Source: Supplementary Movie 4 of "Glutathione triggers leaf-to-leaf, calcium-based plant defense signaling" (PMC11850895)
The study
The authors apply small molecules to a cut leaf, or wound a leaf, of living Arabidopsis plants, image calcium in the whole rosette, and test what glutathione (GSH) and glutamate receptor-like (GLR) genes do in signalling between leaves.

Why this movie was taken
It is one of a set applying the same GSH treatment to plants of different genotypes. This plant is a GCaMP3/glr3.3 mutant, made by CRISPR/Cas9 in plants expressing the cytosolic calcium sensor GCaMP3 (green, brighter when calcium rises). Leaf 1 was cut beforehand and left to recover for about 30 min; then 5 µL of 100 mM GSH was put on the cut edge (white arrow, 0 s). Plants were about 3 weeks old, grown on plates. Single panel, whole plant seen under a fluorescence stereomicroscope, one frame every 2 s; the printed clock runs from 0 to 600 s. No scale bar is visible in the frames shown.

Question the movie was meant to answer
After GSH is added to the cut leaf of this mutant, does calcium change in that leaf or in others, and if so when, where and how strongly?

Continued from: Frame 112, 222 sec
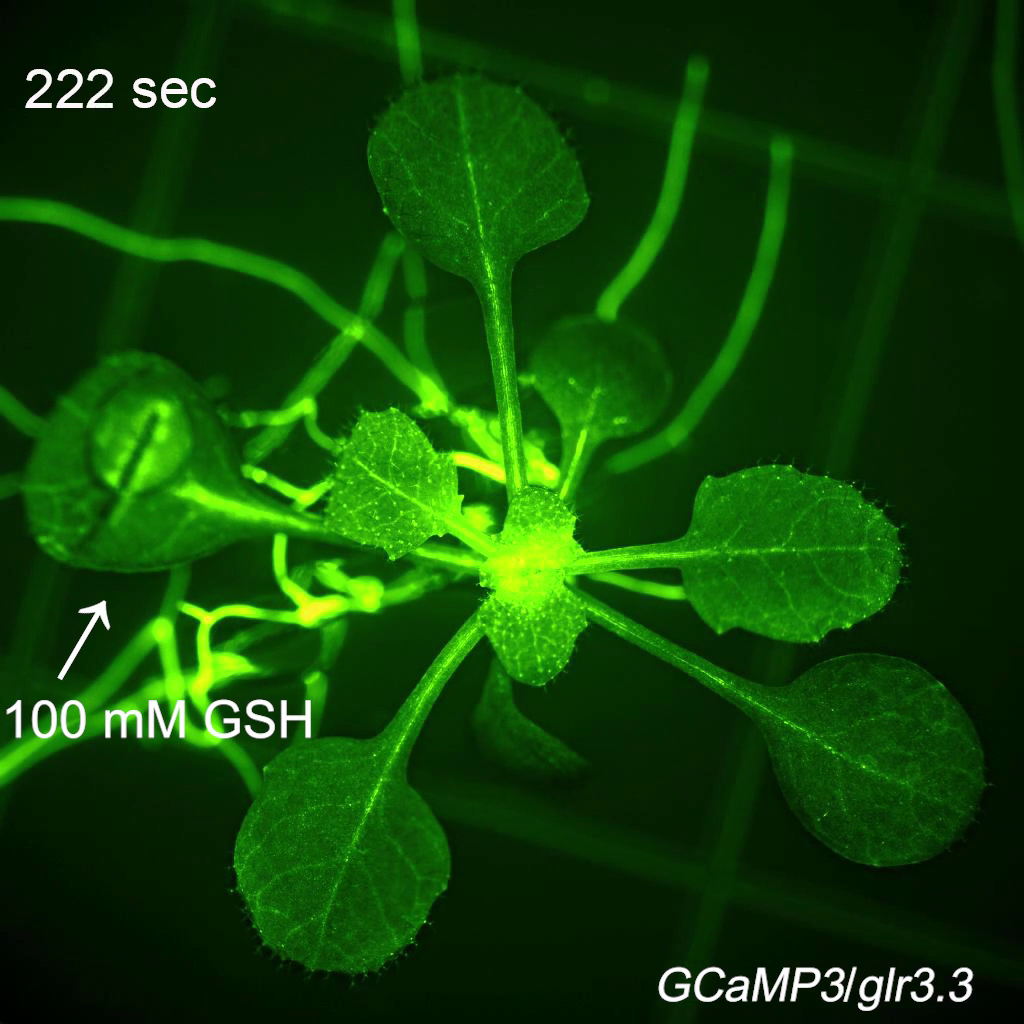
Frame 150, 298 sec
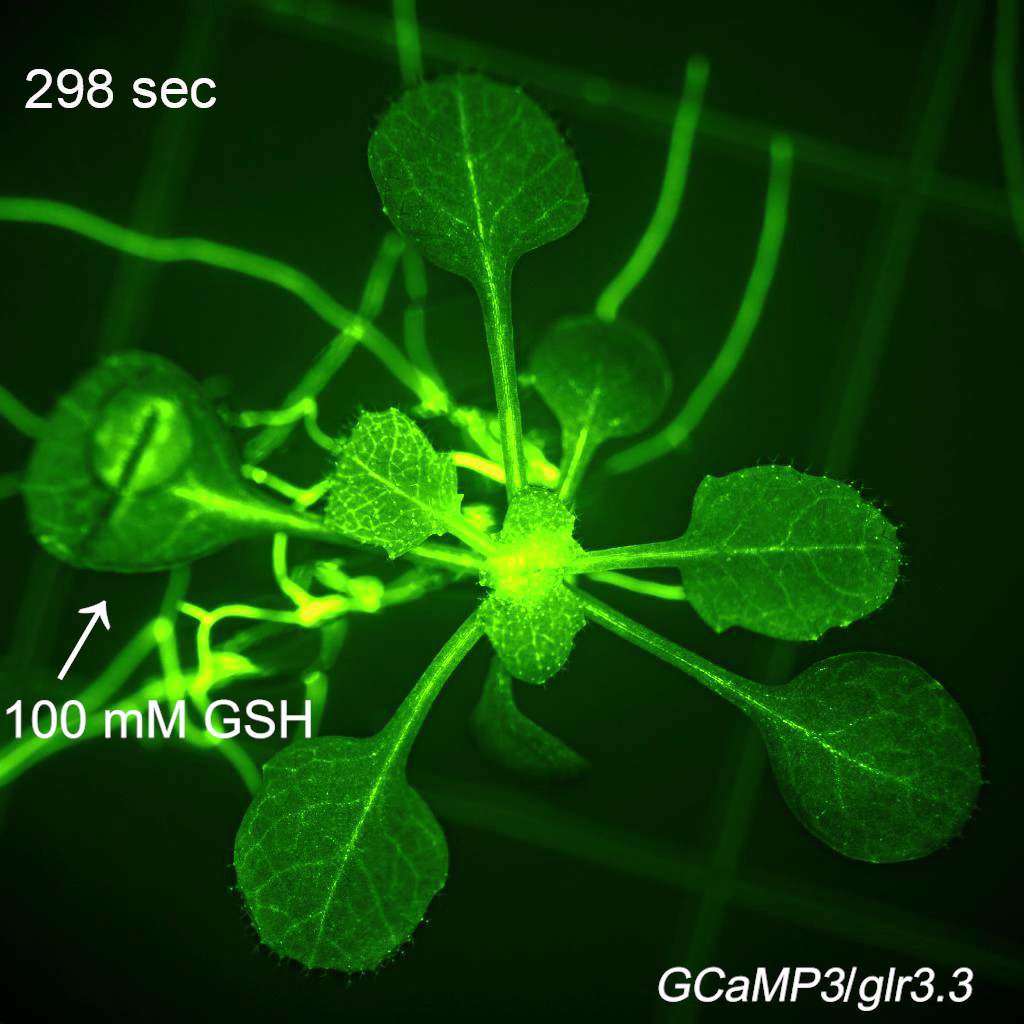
The mutant's vascular calcium rise becomes obvious in one young leaf. In the small toothed leaf beside leaf 1, the second-order veins that had been sharpening since about 150 s are joined by a fine network, which lights up from about 260-275 s near the tip and margins and is clear by 286-298 s. The strongest part is therefore far from the petiole, the same margin-first order that GSH gives in wild-type leaves of this set. One explanation is that a substance carried in the xylem accumulates where the veins end.

One young leaf at the rosette centre shows its main veins as well, and the midveins and side veins of all the mature leaves keep gaining on their blades. The response is thus rosette-wide in the veins, though only the small toothed leaf forms a strong fine network.

Leaf 1's midvein near the cut changes little now, partly because it approaches the top of the display range, while its petiole rises to about 1.6 times its early level.

In wild type, distant leaves respond about 115-200 s after GSH. The mutant's timing is therefore only somewhat late; the main difference is how weak the rise is. Channels other than GLR3.3, perhaps GLR3.6, probably admit this calcium.

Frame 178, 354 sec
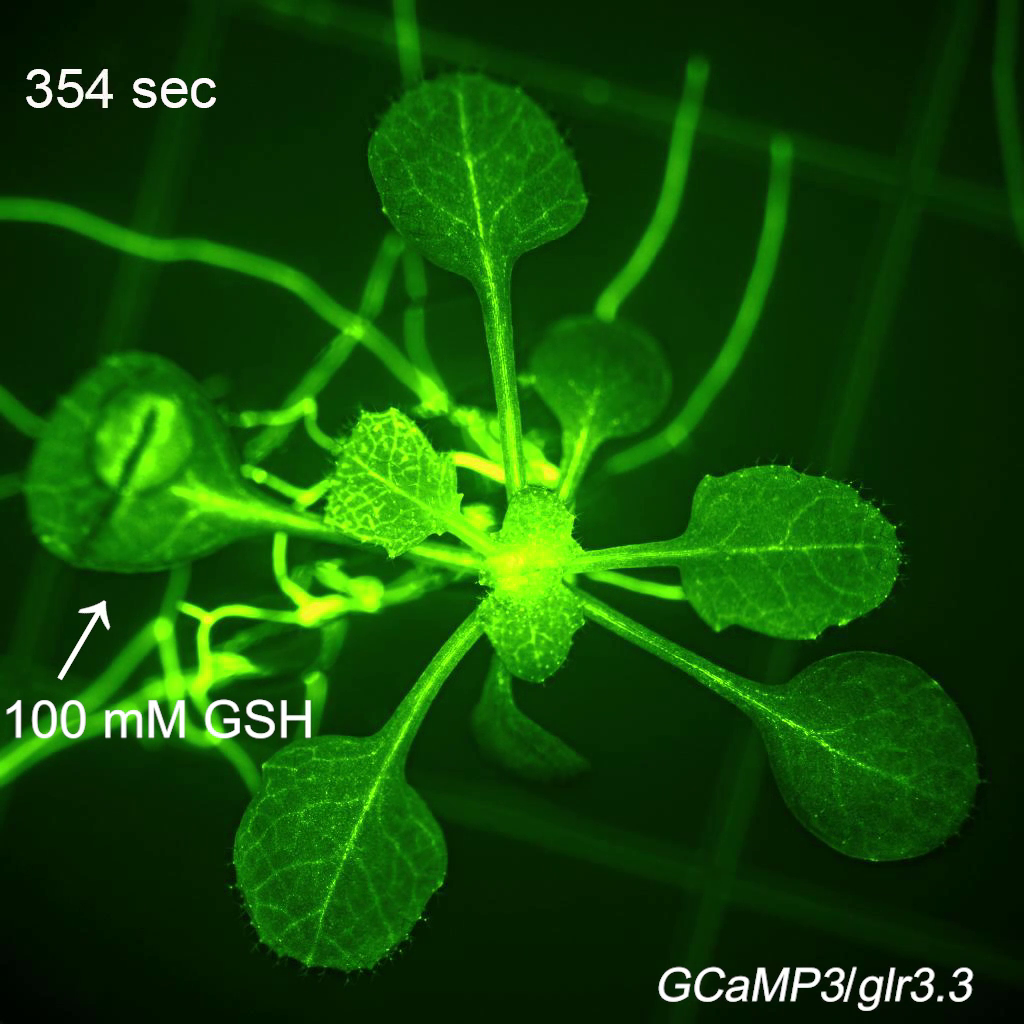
The vascular calcium rise in the mutant keeps building about 300 s after GSH landed, most strongly in one young leaf. In the small toothed leaf beside leaf 1, the minor-vein network brightens and its strands broaden, most toward the tip and margins, where it now outshines much of the midvein. Calcium is therefore probably rising in cells flanking the veins, such as bundle sheath, as well as in the vasculature itself. Part of the gain is shared by the whole image, which brightens slightly, but the pattern of new strands and patches is not. This growth over more than a minute suits a substance leaking from fine veins and opening other channels, perhaps GLRs.

The mature leaves follow more weakly. Side veins become clear in the mature leaf beyond the small toothed leaf and in the leaf on the other side of leaf 1, and the gap between their veins and blades grows by about a quarter.

Leaf 1's petiole brightens to about 1.8 times its early level near the blade and 1.5 times near the stem. Without GLR3.3, calcium thus still rises in several leaves, but slowly and far less than the several-fold rise of wild-type leaves in this set.

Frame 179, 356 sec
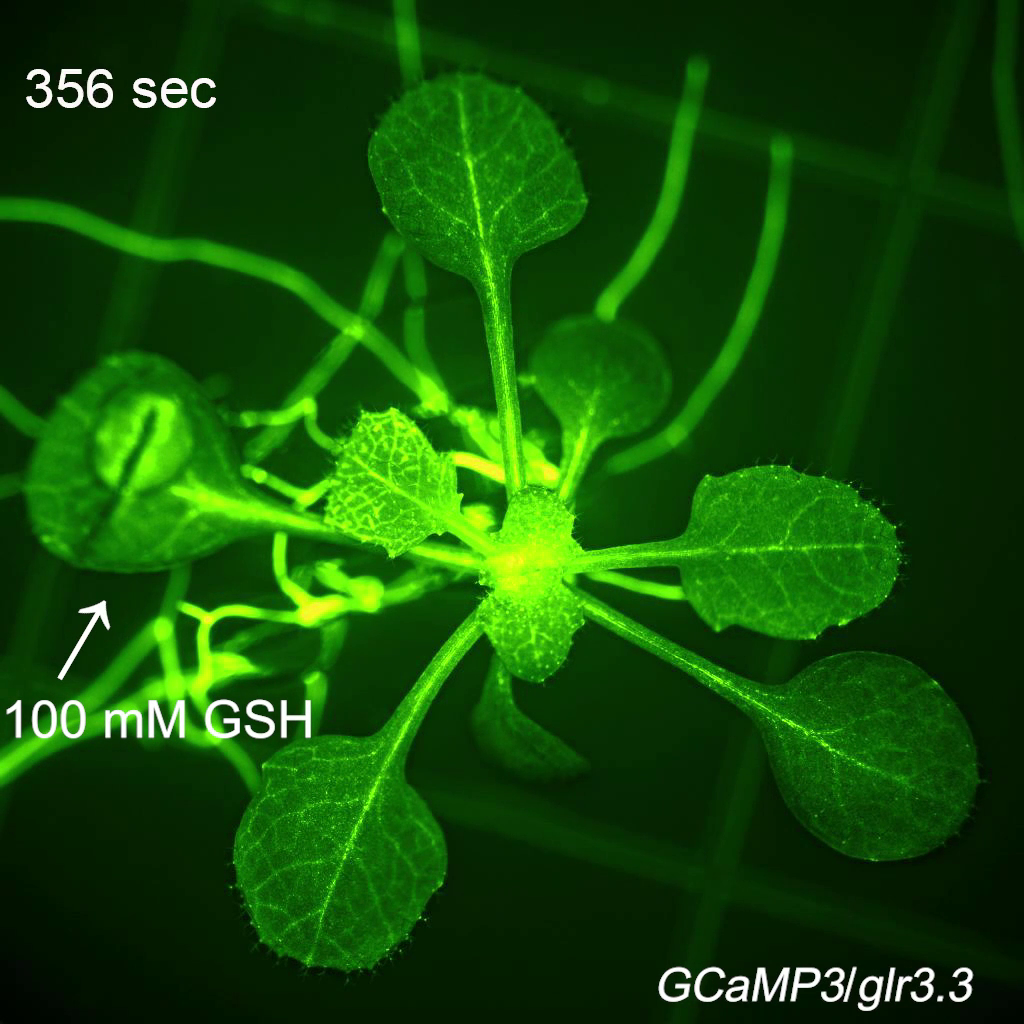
The mutant did not visibly change over these 2 s, about 305 s after GSH landed, so calcium in the small toothed leaf beside leaf 1 is holding its raised level from one frame to the next. Its minor veins keep the same bright segments, strongest toward the tip and margins, and no new strand lights up. This steadiness fits the slow rise described before: calcium entry probably only slightly exceeds removal by pumps, so any further gain is too small to see in one frame. A regenerative wave, in which each cell's calcium triggers the next, would often move a visible distance along a vein in this time.

Leaf 1 keeps its bright cut edge and midvein without a front entering the petiole, and the other leaves hold their faint vein signal. So short an interval cannot show whether the response has peaked.

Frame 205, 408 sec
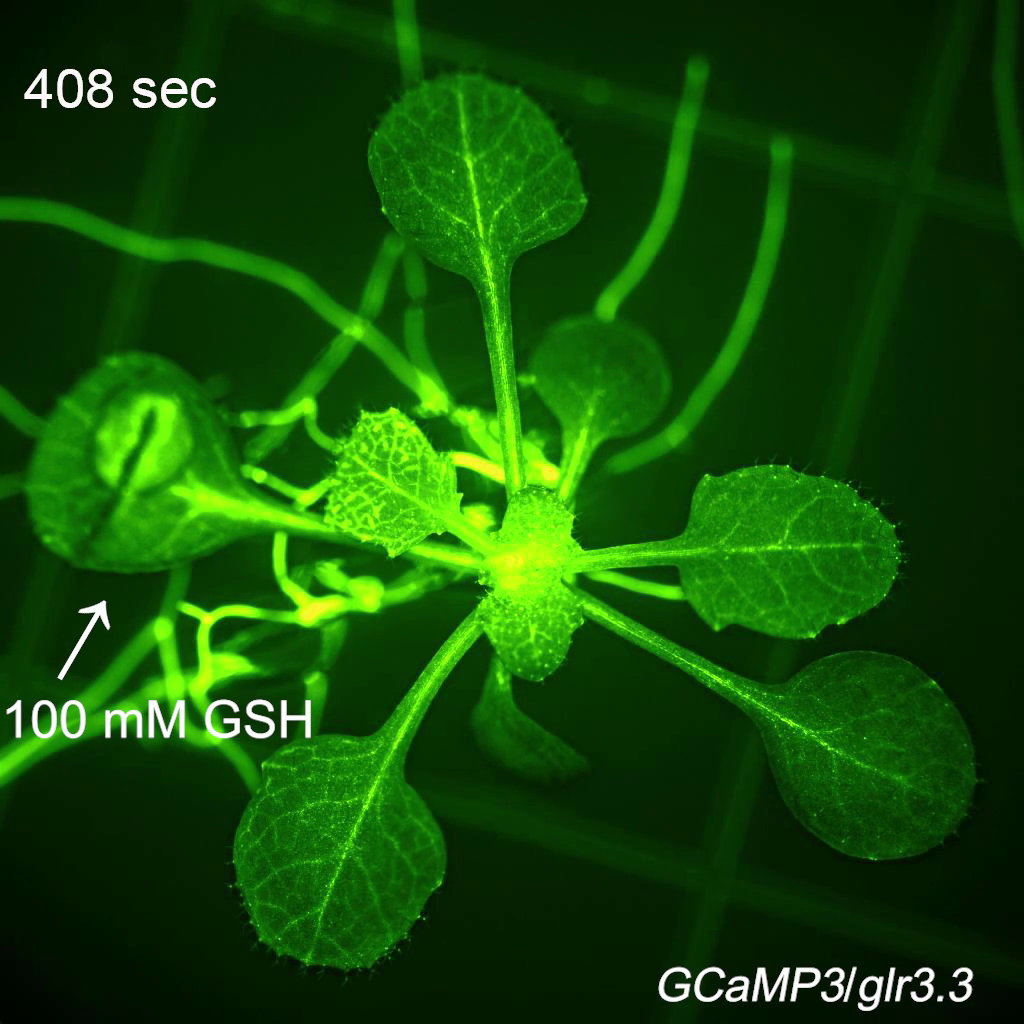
The late calcium rise in the small toothed leaf beside leaf 1 is levelling off, about 360 s after GSH landed, while weaker rises elsewhere continue. In that leaf, the minor-vein network stays bright throughout these 52 s. Some strands toward the tip and on the side away from leaf 1 look slightly thicker and patchier, so flanking cells may still be joining, but the gain is much smaller than between 298 and 354 s. Calcium entry and removal by pumps are probably near balance there. A plateau lasting this long suggests that a stimulus persists around the fine veins, perhaps GSH or a secondary signal in the apoplast, since a single brief trigger would probably have been cleared by now.

In the mature leaves, midveins and side veins still gain slightly on their blades, most clearly in the leaf beyond the small toothed leaf and in the one on the other side of leaf 1, where a branching vein pattern is now easy to follow. Leaf 1's petiole adds a few per cent, and the blade between cut and petiole brightens too. The response without GLR3.3 is therefore strongest in one young leaf but is not confined to it.

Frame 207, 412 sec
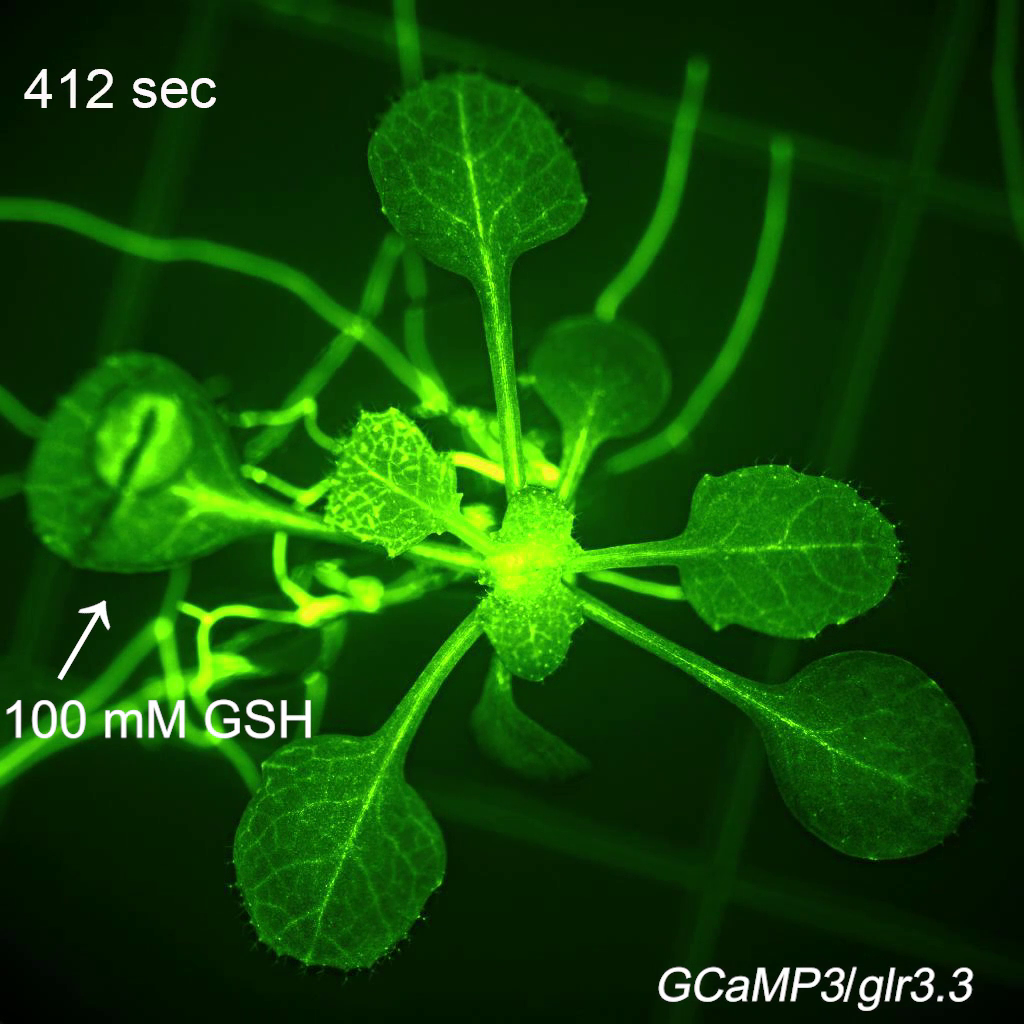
The mutant did not visibly change over these 4 s, about 360 s after GSH landed, so the calcium plateau in the small toothed leaf beside leaf 1 is holding. Its minor veins keep the same bright, patchy segments, strongest toward the tip and margins, and no strand lights up, widens or fades on its own; the slight darkening is shared by roots and background and so is not calcium. Cytosolic calcium there would probably fall within tens of seconds if entry stopped, so continued entry, roughly matched by pumping, is the likeliest reason for the steady signal. Four seconds is too short, however, to tell a true plateau from a very slow rise or the start of recovery.

Leaf 1 keeps its bright midvein and petiole, and the mature leaves keep their raised vein patterns. No fast relay passes between leaves.

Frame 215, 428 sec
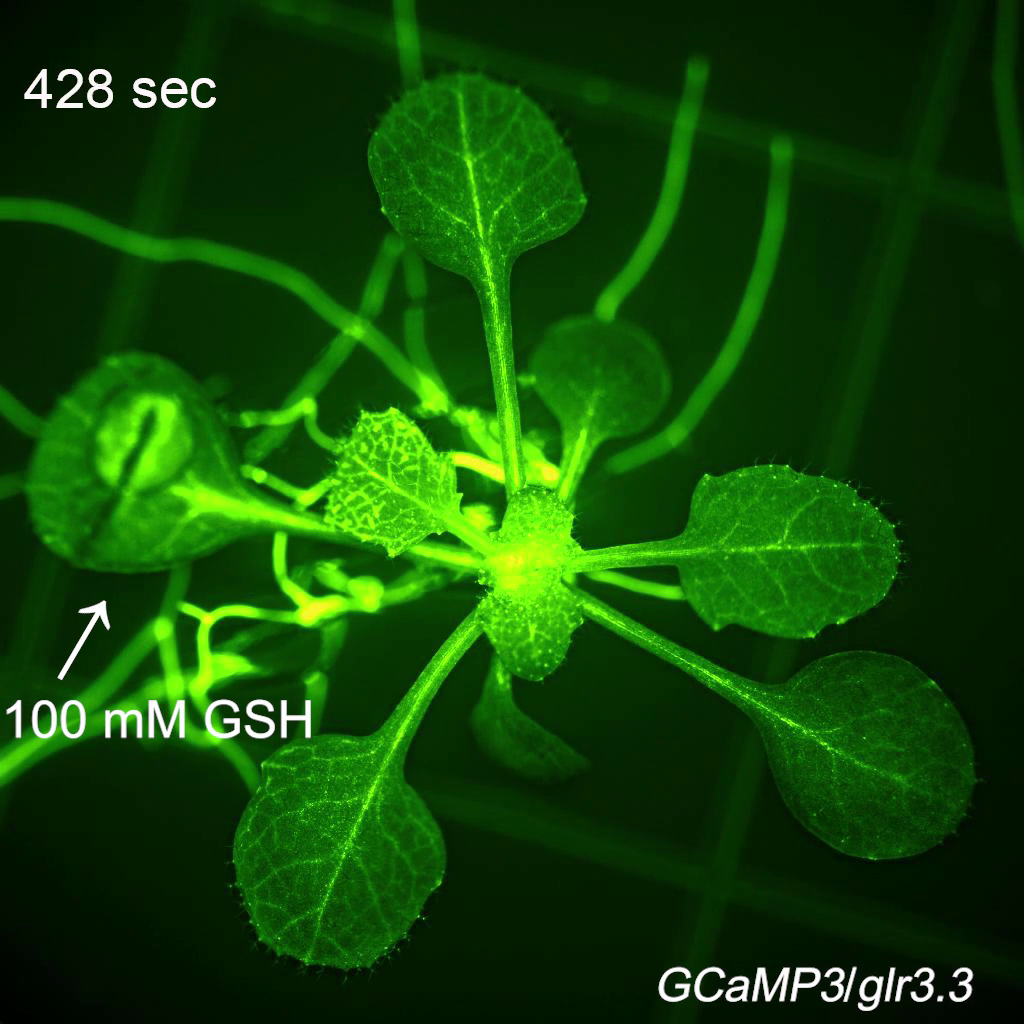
The mutant did not visibly change over these 16 s, so about 380 s after GSH landed the young toothed leaf beside leaf 1 still holds its raised calcium. Its minor veins and the patches flanking them keep the same bright pattern, densest toward the tip and margins, with no new strand and no fading. The vein network has now stayed bright for more than two minutes, which makes one brief trigger less likely and fits calcium entry that is still being driven, probably by a ligand lingering around the fine veins. Slow removal of calcium could also contribute.

The mature leaves hold a weaker response of their own, limited mostly to midveins and side veins, and the blade between the veins does not light up. Leaf 1's midvein and petiole also stay raised as far as the stem. Without GLR3.3 the late response is therefore persistent and follows the vasculature, with little spread into the blade, and recovery has not visibly begun.

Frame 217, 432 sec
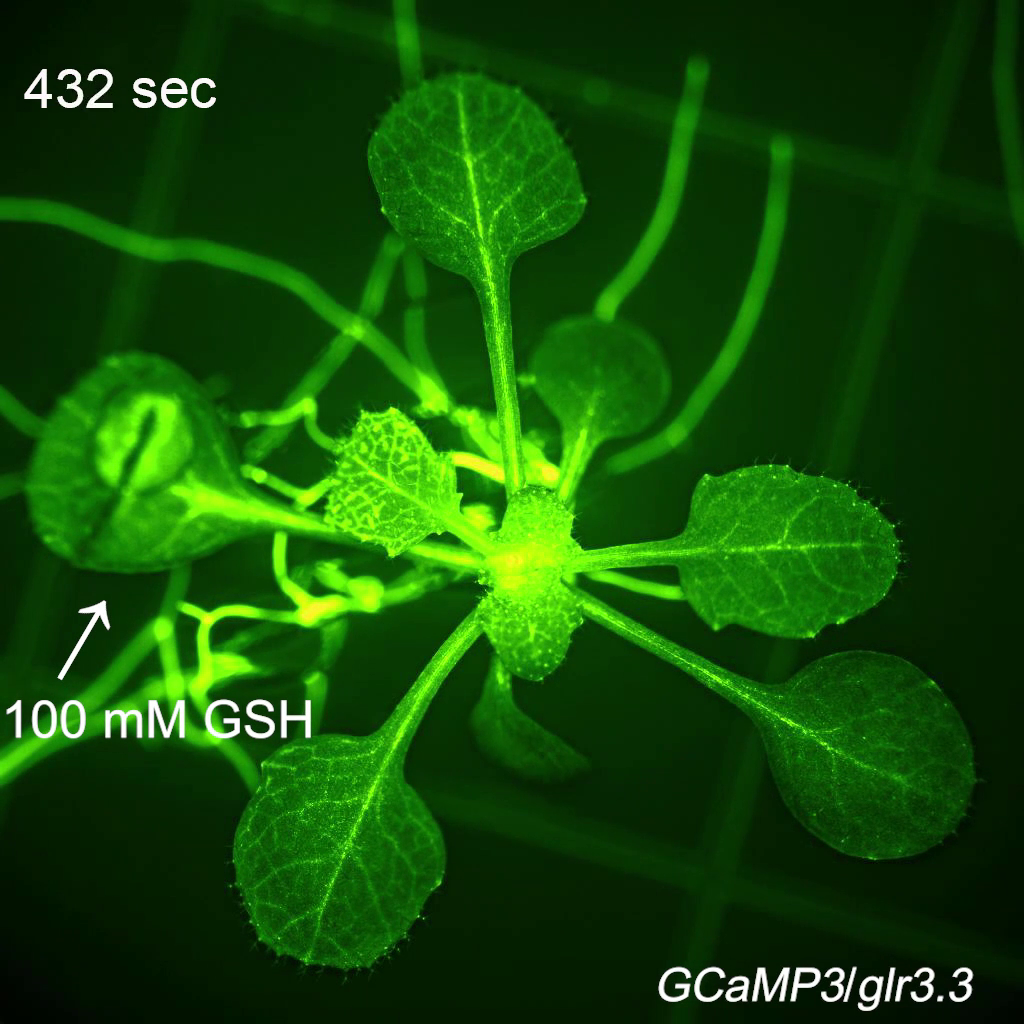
The mutant did not visibly change over these 4 s, so about 380 s after GSH landed the small toothed leaf beside leaf 1 still holds its raised calcium. Its minor veins and the patches flanking them keep the same bright pattern, with no strand appearing, widening or fading; a slight brightening affects the whole image and is not a calcium event. The patches also stay in place instead of passing their signal to neighbouring blade cells, which suggests that calcium entry is maintained where the stimulus or responsive channels are, probably close to the fine veins, and is not being relayed from cell to cell.

Leaf 1 keeps its bright midvein and petiole, and the mature leaves hold their raised but weaker veins. This interval is too short to reveal slow recovery, so it adds only that the late response without GLR3.3 is steady.

